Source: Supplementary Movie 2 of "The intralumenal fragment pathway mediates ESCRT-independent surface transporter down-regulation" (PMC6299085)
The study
The authors follow GFP-tagged surface transporters in Saccharomyces cerevisiae after toxins, heat stress or cycloheximide, and ask by which route the cell handles them and which machinery is needed.

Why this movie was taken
It is the wild-type heat-stress case in a set of live recordings made with different treatments and genotypes. The cell expresses the hexose transporter Hxt3 tagged with GFP and was kept at 37 °C for 15 min, then washed and imaged live at 30 °C. FM4-64 labels vacuole membranes. Three panels show the same field: Hxt3-GFP (left) and FM4-64 (middle), both in inverted grey so that dark means more signal, and the merge (right; presumably GFP green, FM4-64 red, overlap yellow). Images are HILO fluorescence cross-sections taken 1 µm into the sample. The methods say time-lapses were acquired for 5 min, but the frame interval is not given, and no clock or scale bar is seen in the frames supplied.

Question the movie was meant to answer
After heat stress, where is Hxt3-GFP relative to the vacuole membranes, and do its distribution and the vacuoles change over time?

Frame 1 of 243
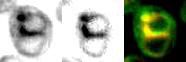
Budding yeast import glucose through plasma-membrane hexose transporters such as Hxt3. When heat damages these proteins, the cell can internalise them and send them through endosomes to the vacuole, its lysosome, for proteolysis. In the classic route, ESCRTs sort cargo into endosomal vesicles, which delivers it directly to the vacuole lumen. In other work, cargo that instead reaches the vacuole's limiting membrane can be cut out as an intralumenal fragment when two docked vacuoles fuse around the rim of their contact zone. The movie asks which membranes hold Hxt3 and whether they remodel.

This cell, already heat-stressed, contains two large vacuoles pressed together, sharing a flattened boundary. Hxt3-GFP is concentrated along that boundary and its thickened end, where it overlaps FM4-64, and is weaker around the outer vacuole membranes. Some transporter therefore already sits on vacuole membrane, although two apposed bilayers would by themselves raise both signals there. A separate, intense Hxt3-GFP and FM4-64 deposit abuts one vacuole; it could be an endosome, a small vacuole or folded membrane. Both lumens are comparatively poor in GFP, the one beside the deposit less so, which may reflect earlier delivery or out-of-focus membrane. The vacuoles look docked but unfused; one frame cannot show whether fusion will follow.

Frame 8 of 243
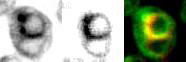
The two vacuoles remain docked but unfused, while their contact zone changes shape. The shared boundary, nearly straight before, now bows into the neighbour that lies away from the deposit, and the vacuole beside the deposit has a rounder outline. Unequal membrane tension or lumenal pressure could curve a flexible contact this way, but so could the vacuoles rolling within the thin optical section.

Hxt3-GFP stays on the boundary with FM4-64, and its thickened end now looks more like a distinct punctum where the two vacuoles part. In other work this rim, or vertex, gathers the Rab, tethering and SNARE fusion machinery; here the punctum might equally be an endosome or a small vacuole wedged in. FM4-64 now almost bridges the gap between it and the original deposit, although Hxt3-GFP still resolves two bodies, so they have drawn closer without evident merging. No boundary fragment has entered either lumen, so these frames show no internalisation yet.

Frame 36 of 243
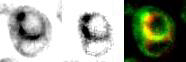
The two vacuoles stay docked without fusing, and Hxt3 remains concentrated in their contact zone. The bow toward the neighbouring vacuole is present throughout this interval, so it looks like a sustained shape of the contact rather than a momentary wobble. The Hxt3-GFP punctum at the vertex is now drawn out and continuous with the boundary. This fits cargo-rich membrane at the rim better than a free endosome, although a wedged organelle lying against the boundary could look the same.

The FM4-64 link to the original deposit comes and goes, and the two bodies are separate again, so my earlier suggestion that they had drawn closer does not hold. Along the boundary FM4-64 is now patchier and weaker while Hxt3-GFP stays strong. Even so, both markers are still a little over twice as bright on the contact as on the far outer membrane of the vacuole beside the deposit, which is about what two stacked bilayers would give. Hxt3 is therefore gathered where the vacuoles touch, but not shown to be enriched beyond membrane stacking. Neither lumen gains a fragment or a lasting rise in GFP, so internalisation is still not evident.

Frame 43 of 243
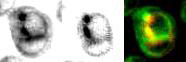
The two vacuoles remain docked and unfused, while their contact relaxes slightly. The bow into the neighbouring vacuole becomes shallower and the boundary now looks nearly straight, tilted a little toward the vacuole beside the deposit. A small, quick bend of this kind suggests a pliable contact responding to shifts in pressure, tension or vacuole position, without requiring fusion.

Hxt3 still marks the boundary, less intensely in its middle than before, and looks stronger toward the far end and on the far outer membrane of the vacuole beside the deposit. Transporter could be spreading laterally, but a small focus change would look similar. FM4-64 is fainter along the boundary, but it also fades on that vacuole's outer membrane, so the dimming does not show that Hxt3 is enriched at the contact.

The elongated body stays bright in both markers and lies along that vacuole's flank, while a weaker Hxt3 line continues past where it meets the boundary. This weakens my reading of it as rim membrane and favours an abutting endosome, small vacuole or membrane fold. No fragment enters either lumen.

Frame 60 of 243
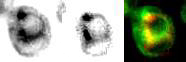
The two vacuoles remain docked and unfused, and their contact is bowed again. The boundary curves into the neighbour away from the deposit as soon as the interval begins and is still curved now, with only shallow fluctuations, while the vacuole beside the deposit stays round. The nearly straight contact of the last interval was therefore a brief dip in a longer-lasting bow, probably as pressure, tension or vacuole position shifts slightly.

Hxt3 on the boundary recovers as a dense, continuous band, then varies in strength. This quick rebound weakens my suggestion that transporter was spreading away from the contact; tilt or focus explains the earlier dimming more easily. FM4-64 remains fainter along much of the band. Compared with the outer membrane of the vacuole beside the deposit, however, both markers fluctuate around a twofold rise at the contact, so simple membrane stacking can account for the band.

The elongated body keeps both markers and its place on the vacuole's flank. FM4-64 briefly joins it to the original deposit, then they separate again, so no merger is evident. Neither lumen receives a fragment.

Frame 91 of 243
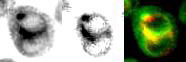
The two vacuoles remain docked and unfused, while the membrane at one end of their contact reorganises. The elongated body first stands steeply along the flank of the vacuole beside the original deposit. From about a third of the way through the interval it lies more obliquely, and by the end its FM4-64 signal tapers inward as a wedge between the two vacuoles. Hxt3-GFP thickens with it into a nearly continuous band. The rest of the contact loses most of its bow, so the bend that remains lies where the oblique body meets the boundary.

An endosome or small vacuole could be settling into the cleft, or folded rim membrane could be turning into the optical section. The closer continuity with the contact makes rim membrane plausible again, so I leaned too far toward a separate organelle. FM4-64 also marks the opposite vertex, but stays weaker than Hxt3 mid-contact, as before.

The original deposit remains distinct, and neither lumen gains a detached fragment. Hxt3 is therefore still held at the contact, with no visible internalisation.

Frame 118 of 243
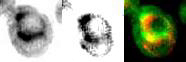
The two vacuoles remain docked and unfused, while membrane at one end of their contact gathers into a more compact mass. The FM4-64-rich wedge loses its long extension up the flank over the first two-thirds of the interval, leaving a shorter body at the vertex. A folded membrane could be drawing in, or an abutting endosome could be turning end-on; the compaction does not settle which.

The contact stays nearly straight as this happens. Hxt3-GFP across it dims and recovers more than once, is weakest shortly before the end, and finishes as a dense band. Such quick, reversible dips fit tilt or focus better than transporter leaving and returning. FM4-64 is strongest at the vertex, but relative to outer vacuole membrane both markers hover around a twofold rise along the contact, so stacking of two membranes remains a sufficient explanation.

Only at the end, the original deposit's FM4-64 spreads down the flank toward the vertex, and an FM4-64 punctum with little Hxt3-GFP appears abruptly beside the neighbouring vacuole. These could be mobile endosomes or membrane crossing the focal plane; FM4-64 structure in an adjoining cell comes into view shortly before, which favours a small focus shift. Neither lumen contains a detached fragment.

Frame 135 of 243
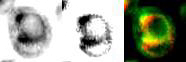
The two vacuoles remain docked and unfused, but the vacuole beside the original deposit now occupies more of the optical section. Its outline becomes rounder as the contact shifts into the neighbour, whose profile gets shallower. This probably reflects the pair rolling or pressing together differently; a single plane cannot show whether either vacuole changed volume.

The FM4-64 punctum beside the neighbour persists throughout, so it is more than a passing flicker. By the end it nearly joins the membrane mass at the vertex, perhaps as an abutting endosome or a fold of the neighbour's membrane. The FM4-64 extension down the flank thins while the deposit stays distinct.

Hxt3-GFP forms a dense band across the contact until just before the end, then weakens away from the vertex as FM4-64 spreads further along it. The balance between the markers can therefore reverse within one image, so a momentary excess of either is no evidence that Hxt3 is being sorted into the contact. Neither lumen contains a detached fragment.

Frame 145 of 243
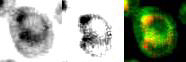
The two vacuoles still show separate profiles, but the contact between them loses its sharp edge. Hxt3-GFP first recovers as a dense band across the contact, then concentrates toward the vertex and, by the end, spreads into a broader, paler zone. FM4-64 withdraws from much of the boundary to the vertex mass early on, leaving only a faint bridge across the rest, and is patchy there at the end. The dip in Hxt3-GFP noted last time was therefore brief, and the balance between the markers shifts too quickly to measure enrichment.

The contact is probably tilting, so that its membrane is seen obliquely. Early fusion could also disrupt the boundary, but one joined lumen and a freed boundary fragment would be needed to support that, and neither is evident. The original deposit stays in place, and the FM4-64 punctum poor in Hxt3 remains beside the neighbour, near the vertex but still distinguishable, so it has not clearly delivered anything.

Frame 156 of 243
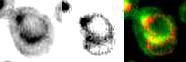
The two vacuoles are still docked with their boundary intact, which argues against the early fusion I raised when the contact lost its edge. Hxt3-GFP first draws into a dense patch near the vertex, then extends along the contact. It ends as a sharp, curved band centred mid-contact and bowed into the neighbour, while FM4-64 again traces both vacuole outlines and bridges the boundary between them. The earlier blur was therefore most likely a tilted or defocused contact returning to edge-on view.

Hxt3 is now strongest across the middle of the contact, whereas FM4-64 is relatively stronger toward the two vertices. In other work, fusion around such a rim would cut out the membrane between the vertices, so Hxt3 sits where it could be internalised; that cut is not seen here.

The FM4-64 vertex mass looks less compact, and the Hxt3-poor punctum beside the neighbour blurs, then reappears. The original deposit persists, and neither lumen contains a detached fragment.

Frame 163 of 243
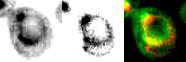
The two vacuoles are still docked and unfused, and Hxt3 is redistributing along their contact rather than leaving it. Hxt3-GFP first fills the curved boundary as a dense band reaching nearly from vertex to vertex. It then fades at the far end and concentrates toward the vertex on the original deposit's side, so the mid-contact peak I stressed last time was not a stable position. Transporter could be moving laterally within the membrane, but a slight roll of the vacuole pair would change the profile just as quickly. A roll also fits the broader Hxt3-GFP rim that now surrounds the vacuole beside the deposit.

FM4-64 still crosses the contact, strongest at that vertex, and runs up the flank toward the deposit, which stays distinct. The Hxt3-poor punctum beside the neighbour also persists. A faint FM4-64 loop appears just inside the flank only at the end, without a clear Hxt3-GFP counterpart, so it is not evidence of an internalised fragment.

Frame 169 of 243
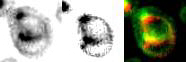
The two vacuoles remain docked and unfused, while their contact flattens and Hxt3 gathers further toward the vertex on the original deposit's side. The curved Hxt3-GFP band first breaks into a lumpy, dense patch there with a weaker tail along the boundary, and ends as a nearly straight contact tapering away from the vertex. FM4-64 strengthens in the same place, so membrane is probably bunching or folding at the vertex, or turning into the section, rather than Hxt3 alone concentrating.

A small Hxt3-GFP lobe appears on the contact's side facing the vacuole beside the deposit, and by the end it is a paler, broader bulge into that lumen. It stays attached and lacks a clear FM4-64 counterpart, so a buckled or tilted contact explains it better than a released fragment.

The faint FM4-64 loop inside the flank is gone, which supports discounting it. The deposit's FM4-64 now stretches along the vacuole's edge beyond its Hxt3-GFP, hinting at more than one membrane there.

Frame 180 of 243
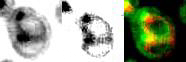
The two vacuoles remain docked and unfused, while membrane at the vertex on the original deposit's side compacts and the rest of the contact broadens. Hxt3-GFP keeps a dense patch there with a tapering tail, briefly extends most of the way along the contact, then ends as a compact mass beside a paler, wider band. FM4-64 is also strongest at that vertex but at the end spans the boundary to the opposite side. A tilting contact would widen both signals this way. The stripes crossing the band resemble an imaging artefact, so they should not be read as separate membranes or fragments.

The Hxt3-GFP bulge into the vacuole beside the deposit merges back into the vertex mass, supporting a buckled or tilted contact over a released fragment. The deposit's FM4-64 extension along that vacuole's edge retracts early, so it is weak evidence for additional membranes there. FM4-64 instead becomes patchier along the flank between deposit and vertex, possibly as small endosomes or folds, without visible transfer of Hxt3. Neither lumen contains a detached fragment.

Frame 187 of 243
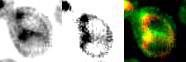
The two vacuoles remain docked and unfused, and the broadened contact returns to a sharper Hxt3 band, which supports tilt as the cause of the earlier widening. Hxt3-GFP first forms a continuous, nearly straight band tapering from the dense vertex mass. By the end the band is thinner and arches into the vacuole beside the original deposit, opposite to its usual bow, with a diffuse haze on the neighbour's side. Pressure could now be slightly higher in the neighbour, or the pair could have rolled so that the contact is cut along a different line. FM4-64 is faint across this part and lies partly within the haze. FM4-64 sits a little toward the neighbour's side of Hxt3-GFP at the deposit and the contact alike, as two imperfectly aligned channels would, so this offset does not show that the two membranes have separated.

FM4-64 fills in along the flank, joining the deposit, vertex and Hxt3-poor punctum more continuously. The patches I suggested might be small endosomes could therefore be parts of one folded membrane, or organelles crowded too closely to resolve. Hxt3-GFP still resolves the deposit from the vertex mass, so no merger is evident, and neither lumen contains a detached fragment.

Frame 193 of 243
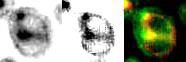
The two vacuoles remain docked and unfused, while Hxt3 again becomes concentrated at the vertex on the original deposit's side. The thin Hxt3-GFP band breaks into a weak, beaded tail as the vertex mass rounds up. By the end that mass is drawn out along the contact, with a faint, broad tail beyond it. FM4-64 follows, spreading from the vertex as a wide bridge across the boundary. The contact keeps a shallow arch into the vacuole beside the deposit, so the reversed bend outlasts a single image, and both markers now overlap more closely along it.

Because FM4-64 lengthens with Hxt3-GFP, folded or obliquely viewed rim membrane explains the mass more easily than transporter moving alone, though an abutting endosome remains possible.

FM4-64 thins along the flank, leaving deposit and vertex distinct, and the Hxt3-poor punctum becomes less distinct. A small Hxt3-GFP spot near the neighbour's edge appears only at the end, too briefly to identify. Neither lumen contains a detached fragment.

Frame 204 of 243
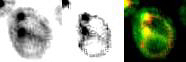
The two vacuoles still have separate profiles, but their contact pivots and then loses much of its signal. Hxt3-GFP recovers as a dense band running from the vertex mass. The band then slants, its vertex end shifting toward the original deposit, so the neighbour takes up more of the section there. At the end, Hxt3-GFP rounds up at the vertex and leaves only a thin oblique line across the contact, while FM4-64 there becomes faint and broken.

Rolling of the pair could tilt the contact out of view, as its earlier recoveries suggest. Fusion could also open it, but the remaining Hxt3 line argues against one joined lumen. Hxt3-GFP looks slightly hazier in the neighbour's lumen, which fits oblique membrane as well as delivery, and no detached fragment is visible.

FM4-64 briefly surrounds a pale centre in the vertex mass, hinting at a small vacuole or endosome, though this is near the resolution limit. The Hxt3-poor punctum becomes distinct again, while the brief Hxt3-GFP spot near the neighbour's edge disappears.

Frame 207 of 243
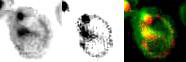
The two vacuoles still have distinct profiles, but their contact is dropping out at the end away from the original deposit. Hxt3-GFP keeps its mass at the deposit-side vertex, now pointed into a wedge whose fainter tail holds its strength only to about mid-contact. Beyond that it falls by roughly half, to its weakest so far, and the boundary's far end cannot be resolved in either marker. FM4-64 lengthens with the wedge to about mid-contact, so folded or obliquely viewed rim membrane still fits better than transporter moving alone.

A local opening at the far vertex would look like this. So would tilt, and the contact is also less slanted, which supports some roll of the pair; nothing yet shows a joined lumen. The small FM4-64 loop beside the vertex mass now lies nearer the neighbour, perhaps as a tiny organelle or two membranes parting, close to the resolution limit.

The deposit and Hxt3-poor punctum remain separate. FM4-64 specks in the neighbour's lumen arrive with a grainier image throughout, so they are not evidence of internalised fragments.

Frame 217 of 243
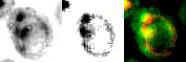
The two vacuoles have probably fused. Hxt3-GFP first pulls into a dense, rounded mass at the deposit-side vertex and leaves only a faint oblique line across the contact. That line then disappears into an even haze spanning both former lumens, while FM4-64 shrinks to a stub beside the vertex. The boundary is thus lost first at its far end and last beside the vertex, as if it opened on one side and stayed hinged on the other. By the end, FM4-64 outlines one oval compartment with no partition. Tilt has hidden this contact before, but never in both markers so completely, and the combined outline keeps its size, so neither vacuole has simply rolled out of view. The unresolved far end in my last note may have been an early sign of opening.

The Hxt3-rich mass remains, now protruding inward with a small loop at its tip. It could be boundary membrane cut out during fusion and still lying against the wall, or folded rim membrane that was never released; no gap separates it from the wall. The lumenal haze could be delivered GFP or oblique membrane, and it pales in the former neighbour by the end. The original deposit persists, so it was not consumed.

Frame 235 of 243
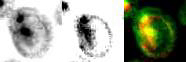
The vacuole still looks fused, and the Hxt3-rich membrane left from the contact is probably moving into its lumen. No partition returns across the former boundary, and FM4-64 keeps a single outline around the side away from the deposit, which makes another transient tilt less likely. The inward-pointing Hxt3-GFP mass quickly loses its small loop and rounds up. It briefly sends a tail, then a separate-looking streak, along the inner side of the flank, and ends as a compact body set further from the wall.

FM4-64 meanwhile spreads from a stub into a broad zone inside the flank, drawn at the end into an oblique band through the Hxt3 body. A boundary fragment collapsing in the lumen would look like this, and would expose Hxt3 to vacuolar proteases. However, the band remains continuous with flank membrane, so a fold, or a boundary rotated toward the flank, is possible; release is not proven. The original deposit stays separate, so it is not the source of this body.

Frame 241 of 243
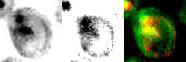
The vacuole still looks fused, and the Hxt3-rich membrane inside it is changing shape rather than visibly breaking down. The compact Hxt3-GFP body quickly stretches from the flank toward the middle of the lumen and ends as a lumpy, oblique bar. FM4-64 withdraws from its band along the flank and broadens between this bar and the original deposit, with its inner tip following the bar. The band I described last time was therefore not a stable shape.

A boundary fragment tumbling or unfolding would carry both markers this way, but the bar still reaches the flank, so an attached fold or partly opened boundary remains possible. The broad FM4-64 patch may be membrane viewed face-on; its fine texture looks like compression. GFP haze is paler in the former neighbour's side, a reminder that complete mixing is unproven, although no partition reaches the far wall. The deposit stays distinct. Hxt3 has probably moved inward with contact membrane, but release and proteolysis are not shown.

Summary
Heat-damaged Hxt3 can reach the vacuole for proteolysis. In other work, cargo on the vacuole's limiting membrane is internalised when two docked vacuoles fuse around the rim of their contact, cutting out the boundary as an intralumenal fragment (PMC9584418). Here two vacuoles stay docked through about frame 207, with Hxt3-GFP concentrated along their contact and at one vertex. The contact is pliable: it bows into one vacuole (frames 8–60), flattens (by about frame 77), bows again (frames 145–163), then arches the other way (frames 187–197) and pivots (frames 200–204), through shifts in pressure or tension, or rolling through the optical section. Between frames 207 and 214 the partition disappears in both markers, first at the end away from the deposit, and FM4-64 then outlines one compartment of unchanged size, so fusion is likely. The Hxt3-rich membrane then shifts inward by about an eighth of the vacuole's width (frame 235) and becomes an oblique bar still touching the flank (frame 241). Release and breakdown are not seen. The 243 frames hold 71 distinct images, each repeated three or four times. There is no clock; if they span the stated 5 min, images are about 4 s apart and the partition is lost in roughly 10 s, about 4.3–4.4 min into imaging.

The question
Partly answered. After heat stress, Hxt3-GFP lies on vacuole membranes, strongest where the two vacuoles meet, and in a persistent FM4-64-positive deposit beside one vacuole (frames 1, 91, 163 and 193). It is weaker on outer vacuole membranes and not concentrated in the lumens. Its distribution along the contact fluctuates, partly with tilt and focus, and FM4-64 is slightly displaced from GFP at both deposit and contact before fusion, so small gaps between the markers are not biological. The vacuoles probably fuse between frames 207 and 214, and Hxt3 moves inward with former contact membrane by frames 235–241. This fits internalisation of a boundary fragment, but the body never clearly separates from the wall. One cell and one plane cannot exclude a fold, test ESCRT dependence or show degradation.

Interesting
First, Hxt3-GFP and FM4-64 are each about twice as bright on the contact as on the outer membrane of the deposit-side vacuole, much as two stacked bilayers predict. Hxt3 may thus enter the contact freely rather than being concentrated there, as found for the transporter Mup1 in ESCRT-mutant cells (PMC9584418). Confidence is low to moderate, because the display clips both signals and FM4-64 is relatively weaker mid-contact in some images (frame 156). Unclipped ratio imaging against vacuole proteins excluded from or enriched in boundaries would test it.

Second, the contact reverses its bow and then pivots shortly before the probable fusion. A changed pressure or tension balance might help open the rim, or the pair may simply have rolled. Confidence is moderate for the reversal and low for its cause. Fast volumetric imaging with osmotic shifts or SNARE inhibition would separate these.

Third, the boundary vanishes from one end and its Hxt3 stays beside the opposite vertex. Fusion may open at one site on the rim, leaving the fragment hinged before release. In the cycloheximide recording of the same series, an Hxt3-rich bar likewise seems to swing from one end. Confidence is moderate for the order and low for hinging. Volumetric imaging with a lumenal dye loaded in one vacuole would time the opening against release. The deposit persists throughout, so it is not the source of the inward body; endosomal markers could identify it.

